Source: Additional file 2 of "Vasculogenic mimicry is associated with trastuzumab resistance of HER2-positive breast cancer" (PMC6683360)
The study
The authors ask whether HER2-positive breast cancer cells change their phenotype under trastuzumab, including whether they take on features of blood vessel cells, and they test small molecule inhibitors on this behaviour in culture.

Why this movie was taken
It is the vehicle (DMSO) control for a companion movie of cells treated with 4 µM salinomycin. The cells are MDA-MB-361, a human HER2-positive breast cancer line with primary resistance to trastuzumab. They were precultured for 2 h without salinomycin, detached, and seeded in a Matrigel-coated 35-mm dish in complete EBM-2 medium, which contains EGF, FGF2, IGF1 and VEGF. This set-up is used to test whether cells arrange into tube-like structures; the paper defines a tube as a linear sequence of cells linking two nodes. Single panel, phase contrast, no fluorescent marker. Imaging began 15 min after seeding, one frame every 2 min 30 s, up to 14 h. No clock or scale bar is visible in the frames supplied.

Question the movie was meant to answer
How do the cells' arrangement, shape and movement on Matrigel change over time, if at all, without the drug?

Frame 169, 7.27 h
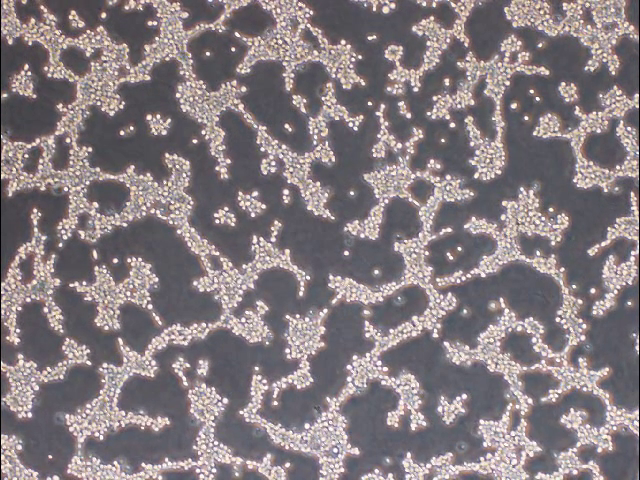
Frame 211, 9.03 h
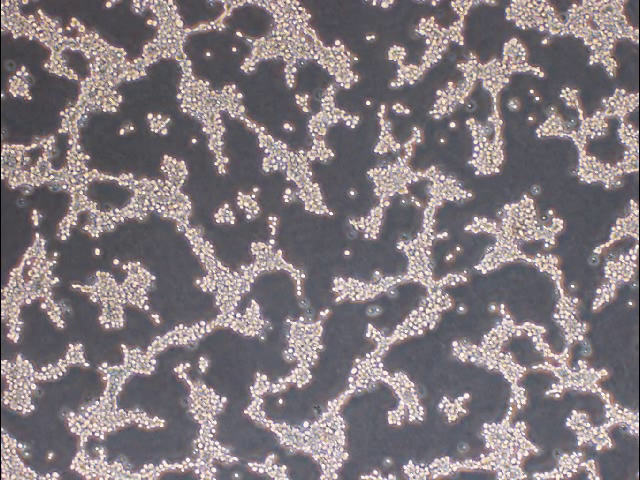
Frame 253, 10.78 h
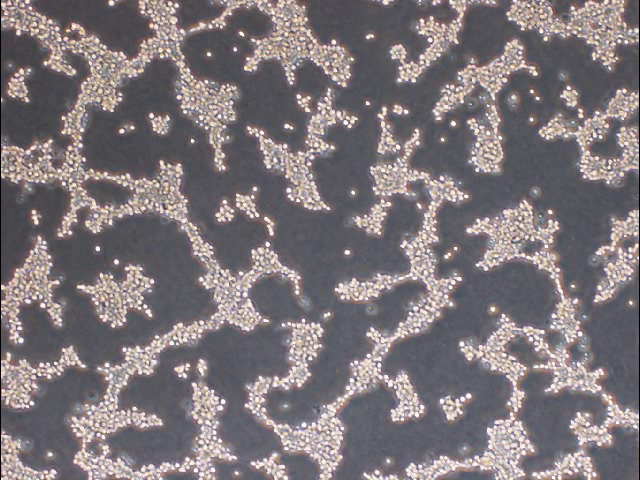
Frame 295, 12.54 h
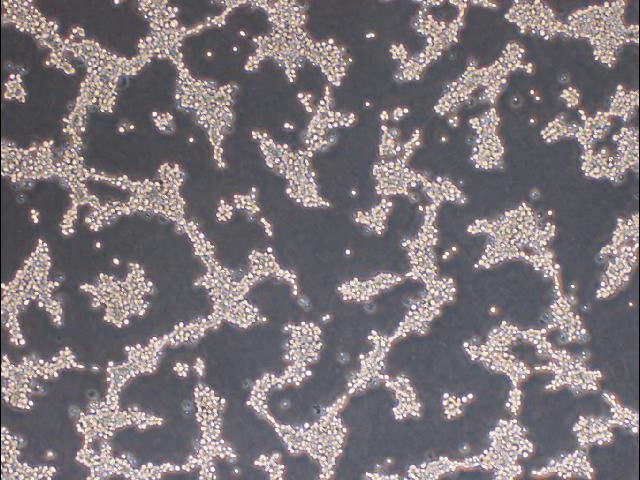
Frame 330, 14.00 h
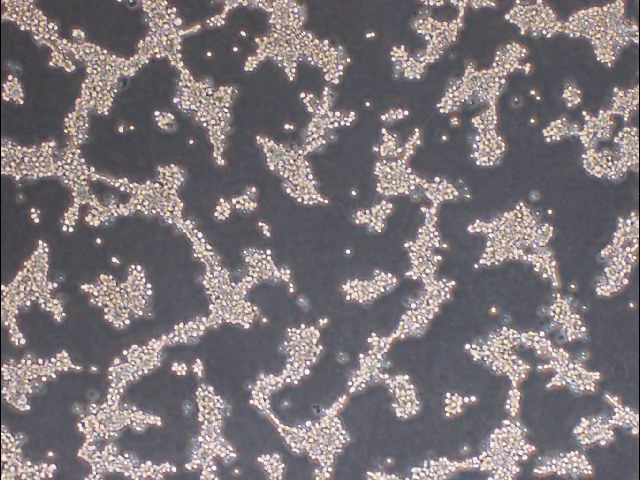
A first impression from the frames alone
Broken strands keep extended ends instead of snapping back. Seen: after the long strand fails at about 8.1 h, the stub on the hub stays extended for roughly two hours before it shortens, while the end on the branched cluster becomes blunt sooner. The straight strand below that cluster parts late, yet its pointed end is still extended at 14 h. Established: a cable under stored elastic tension and little grip generally recoils within seconds to minutes when cut. Inference: these strands may be gripping the gel, or their stress may have relaxed by cell rearrangement, so straightness alone is weak evidence of tension. The difference between the two ends suggests locally different grip or pull.

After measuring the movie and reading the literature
Broken cell strands creep back rather than snap
In one movie of breast cancer cells on a soft gel, joined groups of cells came apart with no large sudden recoil in any of 24 places checked, though there was a small step at the limit of detection and one tiny bead jumped in a single frame.

First, what could not be tested: nothing in this movie measures force, adhesion or gel motion, so whether strands are under tension or gripping the gel stays open.

What is seen is that cell groups in the DMSO movie part without a large recoil. An automatic search gave 26 splits. After viewing them all I removed one blurred, floating-looking object and one repeated site; the remaining 24 of 24 sites opened by less than 2 px (about 7 um) over 10 minutes. Steps of 3 px injected into the data, even into the tip region alone, were recovered above 2 px in 25 of 26 cases. Many sites are small chains, and the reader's two strands had to be measured separately.

The evidence is not all one way. A small step at the split is significant (median 0.3-0.4 px, about 1 um), although splits are chosen at the moment of opening. In the salinomycin movie 8 of 86 tips exceeded 2 px, against 0-3 at pseudo-times; those were not hand-checked and the cells form islands. Small elastic recoil is therefore possible.

On the long strand, both sides were already retracting before the gap appeared near frame 190. Afterwards the hub side moved about twice as fast and the cluster side half as fast, without a step. The reader's timing is wrong: the hub stub does not wait two hours but shortens almost linearly, some 56 um in 3 h, until about frame 280. The cluster end does not blunt; it stays tapered and fixed. The second strand parts at frames 312-314, leaving only 0.7 h of film.

One fast event was missed by sampled frames: a bead at the cluster tip jumped about 5 px (16 um) toward the hub between frames 206 and 207, while cell bodies stayed put. It may be the last thread snapping, or debris. It is a single case.

The best explanation, inferred, is slow creep of contractile cells and gel; local grip and tension-free migration remain rivals. The behaviour is already in print: PMC6834294 reports that on Matrigel narrow clusters break and retract, and interprets this as elastoplastic creep. The source paper's passages and Figs 5, 7 and 8 do not treat strand breakage. What is left as new is tip timing in another cell line and one bead. The finding is real in outline, ordinary in kind, and its timing was misdescribed.

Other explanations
1. Local integrin grip holds the ends (about 18%). For: cluster tip of strand 1 fixed after frame 217; upper tip of strand 2 nearly still. Against: the hub stub slides about 56 um in 3 h. Two strands only; cannot be separated from drag in the creep account.
2. Cells migrate apart with no tension (about 12%). For: slow opening, and separation slows after splitting. Against: small step at the split and bead jump. Not excluded.
3. Artefact hides a fast recoil (about 5%). A recoil between frames would leave a step; injected 3 px steps are found, also when only the tip moves (25 of 26), and drift is under 1 px. Recoil below 1-2 px could be missed.
Bead alone: remnant on a snapping thread about 60%, loose debris or a bleb about 40%; the thread is not resolved.

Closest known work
Nearest: PMC6834294 (opened), 'Matrigel patterning reflects multicellular contractility'. Same: phase-contrast time-lapse on Matrigel, carcinoma lines among others; narrow clusters break and retract, holes merge; interpreted as elastic over minutes and plastic over hours. Left as new: another cell line, tip kinetics around single breaks, and one bead jump; the passages I read did not give these.
PMC12074657 (opened): endothelial network models; thin stretched branches misread as breaks, and network collapse on soft laminin cited; nothing found on recoil.
PMC4571640 and PMC6327038: search results only, not opened.
PMC6683360, the source, opened.

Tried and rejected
Component tip tracking failed in its first setting because both sides stayed joined round the hook. Largest-gap tips jump at frames 206-217 partly through the bead and threshold switching, so recoil was judged from patches. One population script printed nothing. Raw component gap steps above 3 px (8 of 28 DMSO, 54 of 119 salinomycin splits) may include label switching; they were not individually checked and patch tracking replaced them. The frame-237 event was set aside after viewing. My earlier statement that speed is unchanged across a break was dropped: it changes modestly and in both directions.

